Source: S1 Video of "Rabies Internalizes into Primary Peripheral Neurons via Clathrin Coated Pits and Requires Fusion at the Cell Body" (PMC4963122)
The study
The authors grow embryonic rat dorsal root ganglion (DRG) and ventral spinal cord neurons in microfluidic devices, where microchannels (500 µm long, 10 µm wide) separate the neurites from the cell bodies. They add virus on the neurite side and study how it enters neurons and establishes infection. The virus is a recombinant vesicular stomatitis virus carrying the rabies CVS-11 glycoprotein (rVSV CVS G).

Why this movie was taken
It is a live recording to follow single virus particles together with fluorescent transferrin, a common marker of clathrin-mediated endocytosis. Single panel: DRG neurites inside a microchannel, no inhibitor mentioned. Green, calcein (neuronal cytoplasm); blue, virus particles labelled with AF647 ("CVS"); red, transferrin-AF594 ("Tfn"); blue and red overlap looks magenta. The retrograde direction, towards the cell bodies, is bottom to top. Spinning disk confocal, 3 h post-inoculation, one frame every 2 s; printed clock 00:00 to 05:58 (min:s). No scale bar visible.

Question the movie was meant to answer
Do virus particles move within the neurites, in which direction, and how does their behaviour relate to that of transferrin?

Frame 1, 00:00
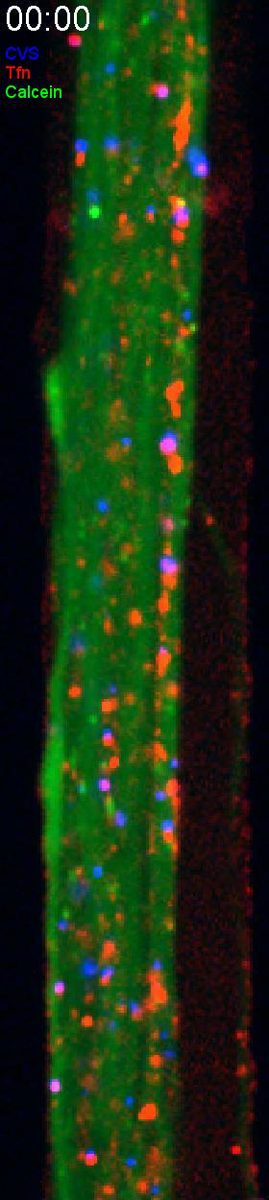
A bundle of living DRG neurites fills most of the microchannel. Calcein is retained in the cytoplasm, so the membranes are intact, and faint lengthwise seams suggest several neurites packed side by side. Their cell bodies lie beyond the upper end, so anything bound for the soma must travel that way. In other work, rabies glycoprotein binds neuronal surface receptors such as p75NTR and NCAM, virions enter by endocytosis, and dynein hauls the resulting vesicles along microtubules. Transferrin binds its own receptor, enters through clathrin-coated pits and passes through early endosomes, from which much of it recycles. The experiment asks whether virions bearing this glycoprotein share that route and whether they then move.

Three hours after inoculation, the neurites have already taken up or bound both cargoes. Transferrin marks many puncta, with larger elongated accumulations along one flank that are probably clustered endosomes. The CVS particles are fewer and discrete. Some coincide with transferrin, others abut it and many stand apart, so the two cargoes share only some compartments. Overlap is limited by optical resolution: a virion is smaller than its spot, and neighbouring vesicles could merge. A single frame cannot separate surface-bound from internalised particles, or moving from stalled ones.

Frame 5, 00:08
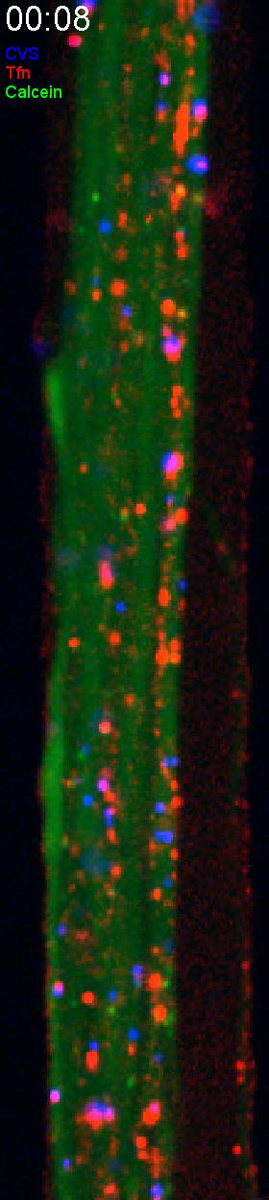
Virions are being carried retrogradely inside the neurites, which the single opening frame could not show. Along the transferrin-rich flank, two spots carrying both CVS and transferrin advance toward the cell bodies in every frame, keeping their label together as they move. That shared motion is stronger evidence than static overlap that virus and ligand occupy one endosome, or two tethered vesicles. If the channel is about 10 µm wide, they cover roughly 5 µm in 8 s, near 0.6 µm/s, too fast and directed for diffusion and consistent with dynein hauling vesicles along microtubules.

The two cargoes also travel apart. A CVS particle with no clear transferrin on it runs up the mid-bundle about 14 µm in the same 8 s, near 1.7 µm/s and almost three times as fast, and a transferrin-only vesicle moves the same way at close to the double-labelled pace. The fast carrier probably has sorted away or lost its transferrin, or never contained enough to detect.

Several double-labelled spots, including two at the outer edge, barely move. They may be surface-bound or in paused endosomes, so co-labelling alone does not ensure transport.

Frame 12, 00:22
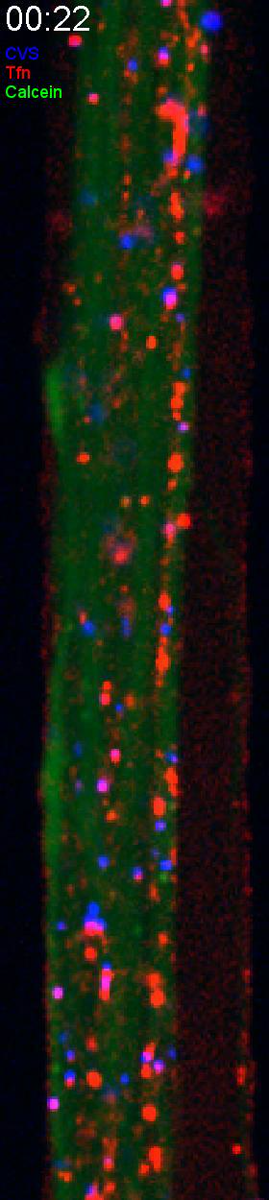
Retrograde transport continues, and neurites move several carriers along shared tracks. The trailing double-labelled carrier on the transferrin-rich flank advances about 8 µm in 14 s, sustaining roughly 0.6 µm/s. In the lower mid-bundle, successive CVS–transferrin carriers run in single file. A later one moves near 1 µm/s for a few seconds, then closes on slower ones ahead, and together they form a short stack still creeping toward the somata. Probably these carriers share microtubules, and differences in motor engagement or local obstruction let them bunch; the stack does not show fusion.

In this fast pair CVS leads transferrin, and the gap shrinks as it slows. Sequential colour capture would produce this, so some pairs I read earlier as abutting or separate may be single carriers.

The two double-labelled spots at the outer edge remain fixed while neighbours pass. Transport is therefore active nearby, but these particles are not engaged in it, either surface-bound or held in stalled endosomes.

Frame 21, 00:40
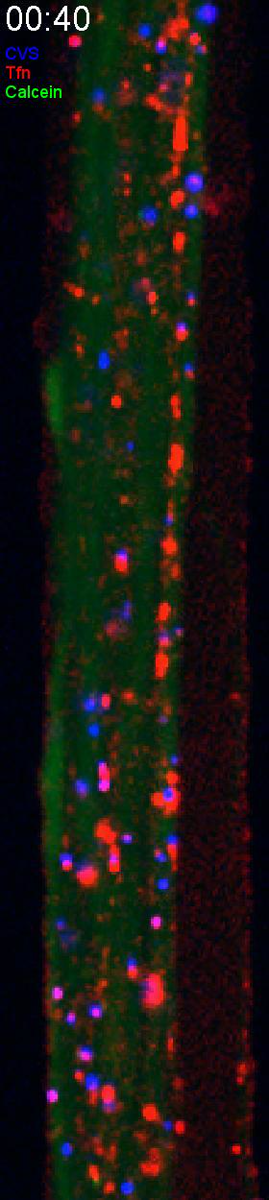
Retrograde transport remains the dominant motion, and a few virus particles now break from it. In the lower bundle, a large transferrin-rich carrier with CVS at its leading end runs toward the somata at roughly 0.7–0.8 µm/s for about 8 s. The earlier stack loosens within seconds, supporting bunching rather than fusion.

On the transferrin-rich flank, the double-labelled carrier followed earlier keeps near 0.6 µm/s. It passes two CVS particles without obvious transferrin that creep the other way, about 2 µm in 16 s. These may be endosomes with weak or opposing motor engagement, or virions drifting with surface receptors; the movie cannot separate these. Lower on this flank, another double-labelled spot appears to slow and then hold still, probably a motor pausing.

The two outer-edge spots have not moved, nor have transferrin specks on the channel wall, so field drift does not explain the transport. Transferrin content alone therefore predicts neither movement nor arrest.

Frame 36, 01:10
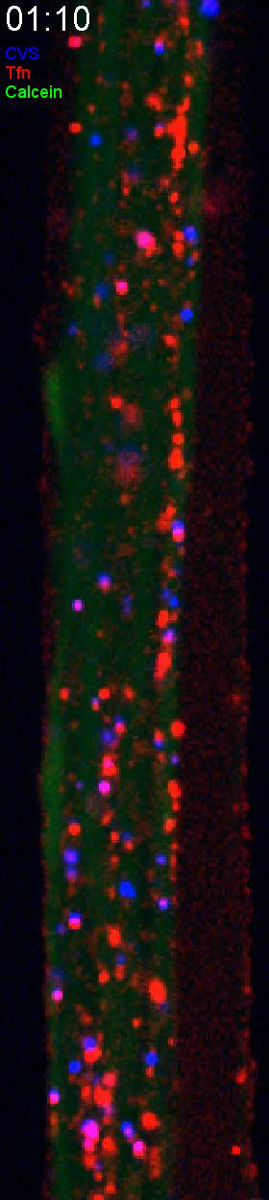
Double-labelled carriers keep running toward the somata, and stationary compartments do not necessarily stop them. A CVS–transferrin carrier in the mid-bundle covers about 13 µm in 30 s, averaging 0.4–0.5 µm/s. It slows briefly beside a transferrin spot that never moves, then continues with both labels, so it probably bypasses a stalled endosome or uses a neighbouring track.

Lower in the bundle, a double-labelled spot holds its place while carriers gather near it again, which supports local obstruction as a cause of bunching. A large transferrin cluster on the flank loses its CVS overlap within 4 s without moving: probably a passing virus, showing that brief overlap need not mean a shared endosome.

The two CVS particles on the flank keep moving away from the somata and now draw apart. One creeps about 2–3 µm; the other covers about 5 µm, over half of it in the last 6 s at nearly 0.5 µm/s. A run that fast suggests a plus-end motor more than passive surface drift. Both outer-edge spots remain fixed, while further double-labelled carriers advance from the distal end. Some carriers blur as they travel, so fading can reflect a change in depth rather than cargo loss.

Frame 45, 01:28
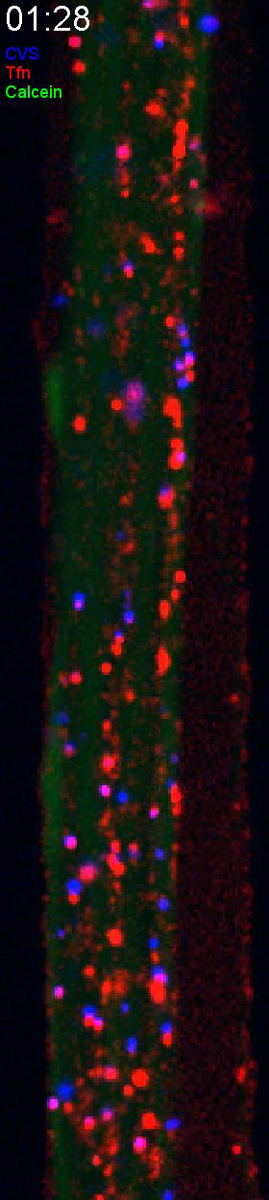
The neurites carry virus both ways along the transferrin-rich flank, and the opposing streams now meet. Two CVS particles with little visible transferrin move steadily away from the somata, about 3 and 5 µm in 18 s (roughly 0.2–0.3 µm/s). Double-labelled carriers climb past the stationary transferrin column toward them, and by 01:28 they form a short string. This crowding comes from crossing traffic, so it is not evidence of fusion. Lower on the same flank, a small spot carrying both CVS and transferrin also travels away from the somata, about 3–4 µm at 0.2 µm/s. Backward movement is therefore not confined to virus lacking transferrin; opposing motors on endosomes fit this better than drift of surface-bound virions, though neither is excluded.

Lower in the bundle, two CVS–transferrin carriers run almost abreast at about 0.5 µm/s, probably on neighbouring microtubules. On the opposite edge, a transferrin-only carrier averages about 0.6 µm/s, so retrograde hauling does not require detectable virus.

CVS also reaches a fixed flank transferrin cluster and overlaps its somatic end through 01:28, at least 6 s: pausing there, docking, or successive arrivals. Both outer-edge spots stay put.

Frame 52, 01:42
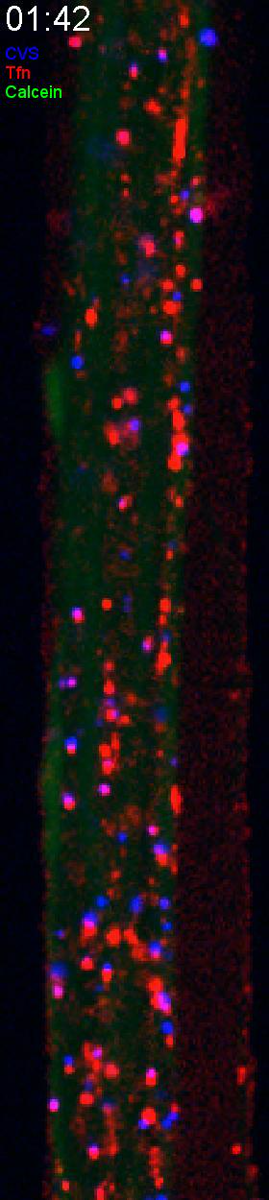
Transport continues both through and past stationary compartments. Near the outer edge, a CVS particle climbs about 4–5 µm in 8 s, reaches a double-labelled spot that has stayed still, forms one large bright spot with it for several seconds, then reappears on the somatic side by 01:42. This looks like passage or brief delay at a stalled endosome, not fusion. Similarly, the CVS overlap on the fixed flank cluster clears within 4 s as virus moves on toward the somata, favouring pausing or successive passage over the stable docking I left open.

The string at the flank crossing breaks up: one double-labelled carrier advances about 7 µm, slowing at the end. Opposite, CVS without detectable transferrin covers about 11–12 µm in 14 s (0.8 µm/s), gaining on a transferrin-only vesicle at roughly 0.4 µm/s. Visible transferrin is therefore not needed for fast retrograde movement; the virus probably occupies a different or more mature endosome, or one with too little transferrin to detect. The lowest outer-edge spot remains fixed.

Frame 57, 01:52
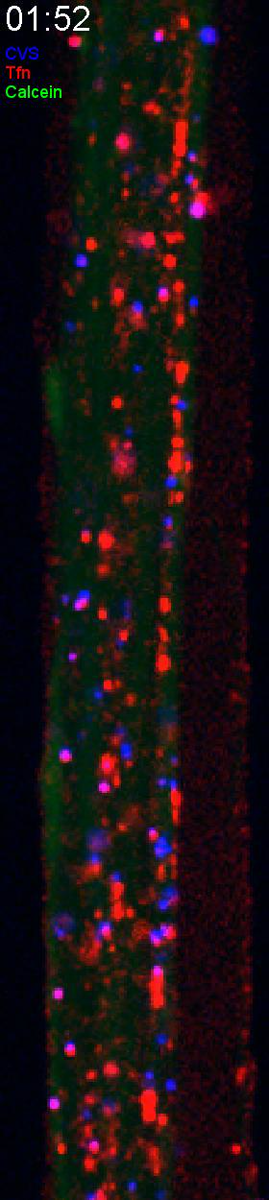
The neurites' carriers switch between running and pausing, so arrest can be a transient state of a transport-competent endosome. On the transferrin-rich flank, the double-labelled carrier that had slowed at the crossing barely moves for about 4 s. It then resumes toward the somata at roughly 0.4 µm/s with both labels, probably through renewed dynein engagement or release from an obstacle.

Opposite, the CVS particle without detectable transferrin keeps gaining on the transferrin-only vesicle. Their gap shrinks from about 2 to under 1 µm, and the virus slows as it closes, as expected if they share a track; they stay separate. Behind them, a double-labelled carrier covers about 7 µm in 10 s while the next manages only about 2 µm and then halts, so shared cargo does not set a common speed.

Along the fixed flank cluster, CVS slips about 1.5 µm away from the somata and loses its transferrin overlap without the cluster moving, again suggesting passage. The lowest outer-edge spot stays fixed.

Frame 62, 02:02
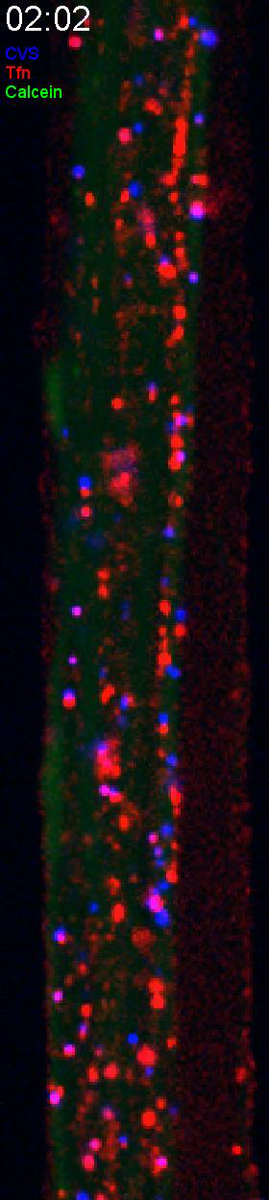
Virus can overtake a transferrin carrier instead of queuing behind it. Near the outer edge, the CVS particle without detectable transferrin draws level with the transferrin-only vesicle at 01:58. It then leaves that vesicle behind as the vesicle nearly stops, covering about 4–5 µm to its 2 µm. This weakens my reading that they share a track: neighbouring microtubules, or stepping around, fit better.

Behind them, a double-labelled carrier advances about 5 µm from the immobile outer-edge spots and makes a similar pass. At 01:58–02:00 it merges with a second transferrin-only vesicle, then by 02:02 has moved on with its own transferrin while that vesicle stays put. Brief overlap here is again passage, not fusion.

In the mid-bundle, another double-labelled carrier climbs about 6–7 µm, then slows just short of a fixed double-labelled spot, consistent with local obstruction or a motor pause. On the flank, the CVS particle that slipped off the fixed transferrin column keeps going away from the somata, another 2–3 µm in 10 s. Nearer the distal end, CVS and transferrin spots crowd together below two stationary virus-bearing spots while more virus arrives from the distal side. They advance slowly toward the somata as a group, with no evidence of fusion.

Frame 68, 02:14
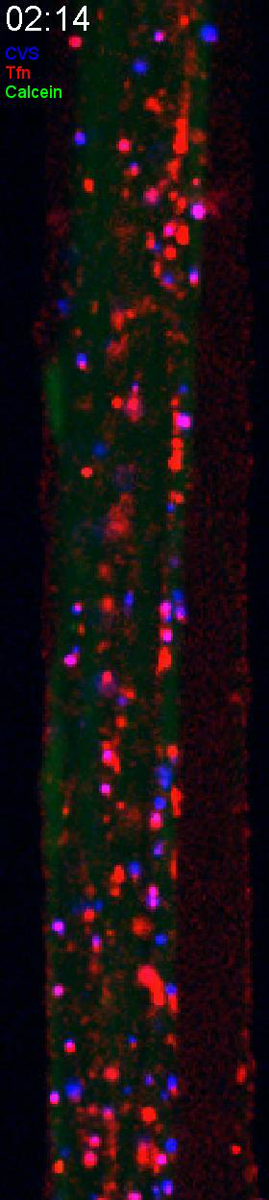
The neurites are also hauling large endosomes, and virus travels faster along the same stretch. Near the transferrin-rich flank, a big round transferrin compartment advances about 4 µm in 12 s, slowing as it meets an elongated, stationary transferrin body at 02:08. The two look like one mass for several seconds, then draw out with the larger part on the somatic side. That suggests squeezing past, though docking or fusion cannot be excluded. Its slow pace probably reflects greater drag or crowding.

A CVS particle without detectable transferrin pauses beside this compartment, then leaves it at about 1 µm/s and passes another fixed transferrin compartment. Just above, another CVS particle creeps about 1 µm away from the somata. Nearer the somata on this flank, the virus already moving backward covers almost 4 µm more at 0.3 µm/s, so direction differs between neighbours and such a reversal can be sustained.

Near the outer edge, the overtaking virus slows and stops by about 02:08, roughly 2.5 µm beyond the vesicle it passed, which stops too. Behind them, the second transferrin-only vesicle hops nearly 2 µm and halts, while the double-labelled carrier that passed it runs on at 0.5 µm/s. Its CVS leads transferrin on fast steps and coincides with it on slow ones, as sequential capture of one carrier would give. The fixed outer-edge spots remain in place.

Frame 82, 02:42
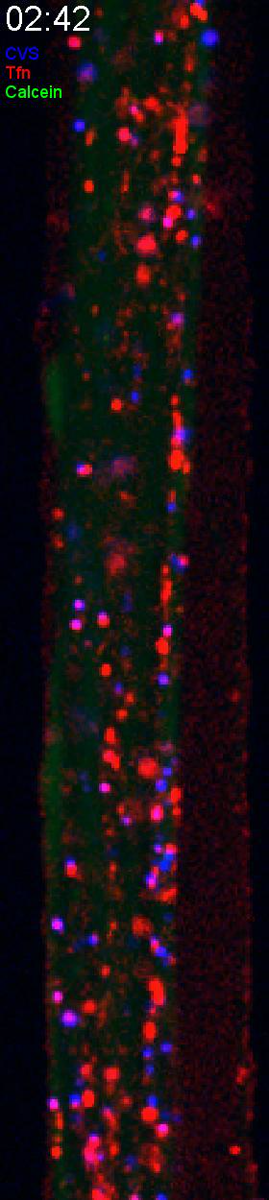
The neurites pull a large endosome free of the obstacle that had held it. The round transferrin compartment leaves the elongated stationary body by about 02:24, slips past a second fixed compartment, and runs toward the somata at a steady 0.5–0.6 µm/s, about 10 µm in all by 02:42. The fixed bodies stay behind, so squeezing past fits better than lasting fusion. Its earlier slowness was therefore probably crowding more than drag from its size.

Along the outer edge, the double-labelled carrier keeps running at about 0.5 µm/s. It passes first the overtaken transferrin-only vesicle, at 02:32, and then the virus that had overtaken it, at 02:36; both have been halted since about 02:08 and stay put. A fast carrier can thus arrest for half a minute on a stretch still open to others. The second halted transferrin-only vesicle is also still in place, and another double-labelled carrier climbs up to overlap it by 02:42, which may be passage or docking.

On the opposite flank, the virus travelling away from the somata covers about 3 µm more and stops by 02:28, after roughly 10 µm in 40 s. Nearest the somata, a double-labelled spot that is still until 02:18 starts retrograde motion, then blurs, probably changing depth. Lower outer-edge spots remain fixed.

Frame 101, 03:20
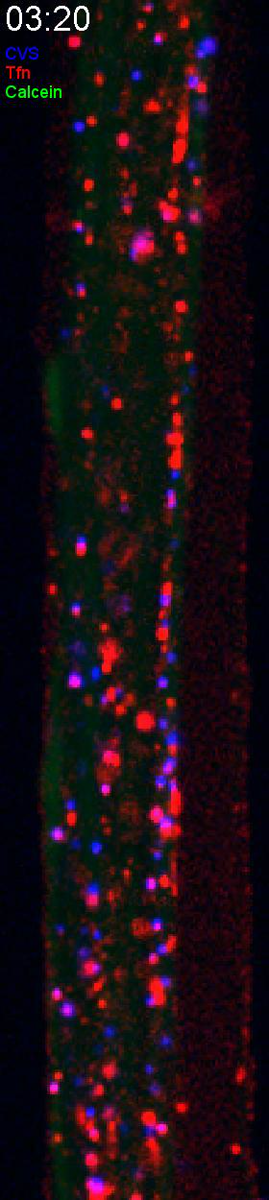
The neurites' transport machinery releases and recaptures carriers, so running and holding are phases rather than fixed properties of an endosome. The large round transferrin compartment that had been running advances about another 2 µm by 02:48, then stays put through 03:20 while smaller cargo keeps moving around it. Its motors have probably disengaged, or it has met a local obstruction or tether.

Large endosomes move the other way too. In the mid-bundle, a broad, blurred transferrin compartment that has barely moved since 02:24 leaves its place after 02:54 and travels about 4 µm away from the somata by 03:20, while retrograde carriers pass it. Plus-end motors probably drive this, so the backward traffic is not only virus on the surface.

The opposite change probably occurs at the outer edge. A double-labelled spot that is still until 03:00 has left its place by 03:08, and a similar spot then appears progressively nearer the somata, about 4 µm on by 03:20. If they are the same, its cargo was already transport-competent. Two lower spots still hold, even as virus crosses them near 03:00 and clears by 03:08.

Nearer the somata, a blurred, nearly stationary transferrin compartment gains strong CVS overlap from 03:08 to 03:20. Virus may be collecting there, though a change in focal depth could add to it.

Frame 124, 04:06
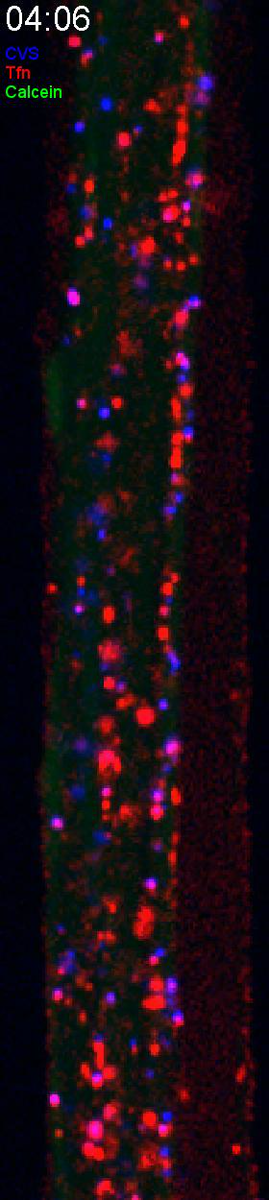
The neurites keep moving virus past endosomes that stay parked, so the holding phase can outlast many passing carriers. The large round transferrin compartment that stopped by 02:48 is still in place at 04:06, favouring a tether or lasting motor disengagement over a brief pause. Along the flank, more CVS lies beside the fixed transferrin column nearer the somata, while the crowded stretch below thins; this fits net retrograde flow, although individual carriers cannot be followed securely here.

At the outer edge, a double-labelled spot that holds through 03:50 is gone by 03:58, while its neighbour stays; departure, focus change or label loss are all possible.

The blurred transferrin compartment loses most of its CVS overlap by 03:44, so my suggestion that virus was collecting there now looks wrong; passage or a shift in depth fits better. Near the somata on the flank, a CVS particle creeps about 2 µm the other way in 46 s while adjacent transferrin stays fixed, slow enough to suggest surface drift or opposing motors.

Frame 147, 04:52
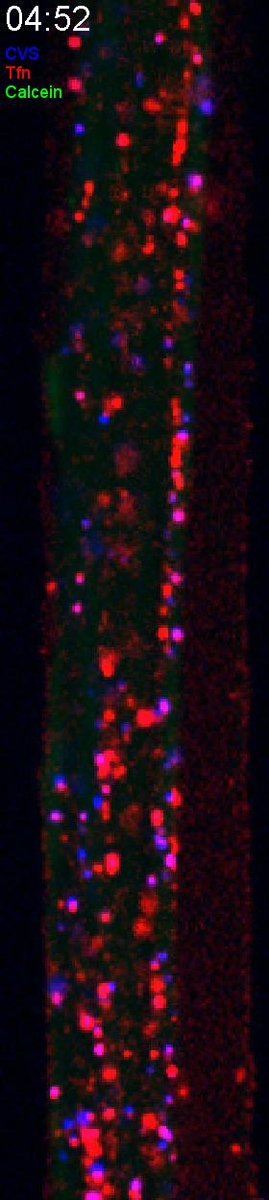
The neurites sustain retrograde virus supply, and parked endosomes neither clear nor block it. At the outer edge nearer the somata, a bright double-labelled carrier probably advances about 8 µm by 04:36, near 0.3 µm/s, passing a transferrin spot on the way. Lower on this edge, CVS overlaps a fixed double-labelled spot at 04:36, and what is probably the same virus lies about 5 µm beyond it by 04:52, with the spot still in place.

Large compartments also move in phases. A broad transferrin compartment, blurred by depth, travels about 5 µm in the mid-bundle, then slows after 04:36. Lower down, a transferrin-rich carrier with some CVS advances about 3 µm from 04:28, then nearly halts by 04:52. The round compartment parked since 02:48 has now held for two minutes, which strengthens the case for a tether or lasting motor disengagement.

A CVS particle with little transferrin also stays put as transferrin carriers pass, so virus outside obvious transferrin endosomes is not always mobile; it may be surface-bound.

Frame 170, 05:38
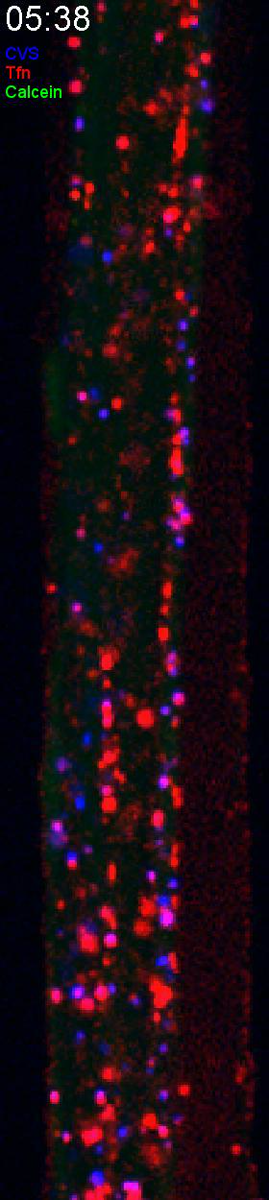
The neurites keep supplying virus, but carriers on both sides of the distal bundle pile up into temporary traffic jams. Toward the outer edge, a strongly double-labelled carrier probably advances about 5 µm from 05:08 to 05:30, near 0.2–0.3 µm/s, passing a transferrin compartment that never moves. It joins what looks like one mass, yet by 05:38 separate CVS, transferrin and double-labelled spots are resolved again. This is bunching, not wholesale fusion.

On the opposite flank, several transferrin carriers, some with CVS, converge from 05:16 and form a broad accumulation. From 05:28 a bright group carrying both CVS and transferrin pulls away from its somatic edge and advances about 2.5 µm by 05:38, also near 0.25 µm/s, while the bulk of the transferrin stays where it was with little CVS left on it. The jam therefore releases virus together with some transferrin; tethering or fusion among the compartments left behind remains possible.

In the mid-bundle, mixed carriers line up distal to a stationary transferrin spot, consistent with a shared, partly obstructed track. The round compartment has now held for nearly three minutes, and two outer-edge double-labelled spots also stay fixed.

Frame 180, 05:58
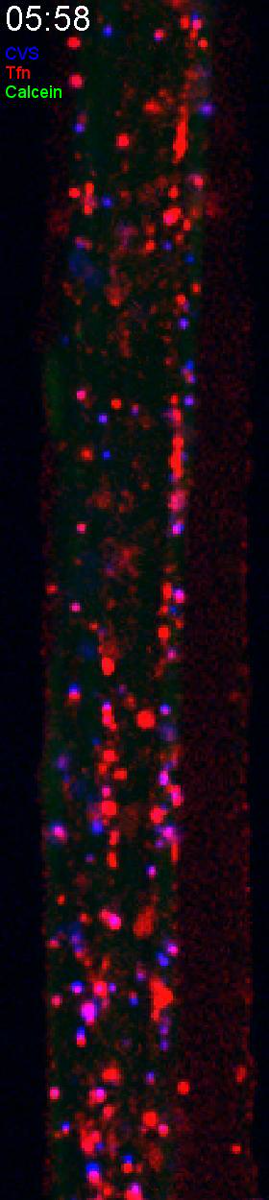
The neurites are still hauling virus toward the somata as the recording ends, and crowding again slows carriers without stopping the flow. In the distal bundle, a large transferrin-rich carrier with CVS at its leading end advances about 6 µm in 20 s. It peaks near 0.5 µm/s, blurs as its depth changes, then slows beside fixed transferrin compartments. A CVS particle without obvious transferrin follows at about 0.9 µm/s and slows as it closes on this carrier, as a shared track or congested region would produce.

On the flank, a double-labelled carrier probably runs about 2 µm in 4 s, then creeps below a fixed transferrin compartment, while a small double-labelled spot beside it stays put. The round compartment has now held for over three minutes.

Across the movie, virus moves predominantly retrogradely, both with transferrin and without detectable transferrin. Co-labelling fits a shared endocytic route for some virions, but does not show how they entered, and it predicts neither speed nor arrest.

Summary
DRG neurites take up virus and transferrin and haul many of the carriers toward their cell bodies, probably by dynein on microtubules. By 00:08 double-labelled carriers were advancing at about 0.6 µm/s, assuming a 10 µm channel, and one virus without clear transferrin at about 1.7 µm/s. Most runs lay between roughly 0.2 and 1 µm/s. A minority moved away from the somata, mostly at 0.1–0.3 µm/s with spells near 0.5: virus alone (00:40 to 02:28), a spot with both labels (01:28) and a large transferrin compartment (02:54 to 03:20). Carriers bunched and separated near stationary compartments, and virus passed fixed double-labelled spots (01:42) and overtook a transferrin vesicle (02:02).

Endosomes also changed state. One double-labelled carrier paused and resumed (01:52). The overtaking virus itself stopped by 02:08, and another carrier then passed it. A large round transferrin compartment squeezed past an obstacle (02:14 to 02:42), then stopped by 02:48 and stayed parked to the end. Traffic continued around it, with distal crowding at 05:38 and virus still arriving at 05:58. Calcein dimmed strongly, mostly before 01:10. Bleaching probably explains this, because sustained directed transport argues against neurites dying.

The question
The movie answers clearly that virus moves within or along the neurites and that its motion is predominantly retrograde: 00:08 to 00:22 and 01:42 to 02:02 show this best. The exceptions at 00:40 to 01:28 and 01:52 to 02:28 include one virus that covers about 10 µm away from the somata. In other DRG cultures, rabies virions also move mainly retrogradely, averaging about 0.9 µm/s, with a minority of backward steps (PMC4148448).

It answers the transferrin relationship only partly. Some virus and transferrin move together over several micrometres (00:08, 01:10, 02:42), which fits a shared endosome. Other virus moves without detectable transferrin and can be faster (00:08, 01:42, 02:14), and some transferrin moves without virus (01:28). Both also remain stationary, together or apart. Resolution, depth and sequential capture limit overlap, and imaging at 3 h, without an inhibitor, cannot show how virions entered.

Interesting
1. Long-parked compartments beside active traffic. The round transferrin compartment held for over three minutes after running, so it could be tethered or have lost active motors. I am confident of the arrest, not its cause. Imaging labelled dynein, actin and microtubules would test this; acid quenching of a pH-sensitive virus label would identify surface-bound spots among the fixed particles.

2. Virus running fast without visible transferrin. These carriers may be later endosomes from which transferrin has recycled, or may never have held much. I am moderately sure they are distinct, since one overtook a transferrin vesicle and carried at most a weak transferrin signal of its own. Live Rab5 and Rab7 markers and simultaneous two-colour capture would help.

3. Sustained movement away from the somata. This could reflect opposing motors or surface drift. I am confident of the motion, which includes transferrin-bearing carriers and so favours motors on endosomes, but the movie does not show the mechanism. Stripping surface virus, then acutely inhibiting dynein or kinesin, would separate these.

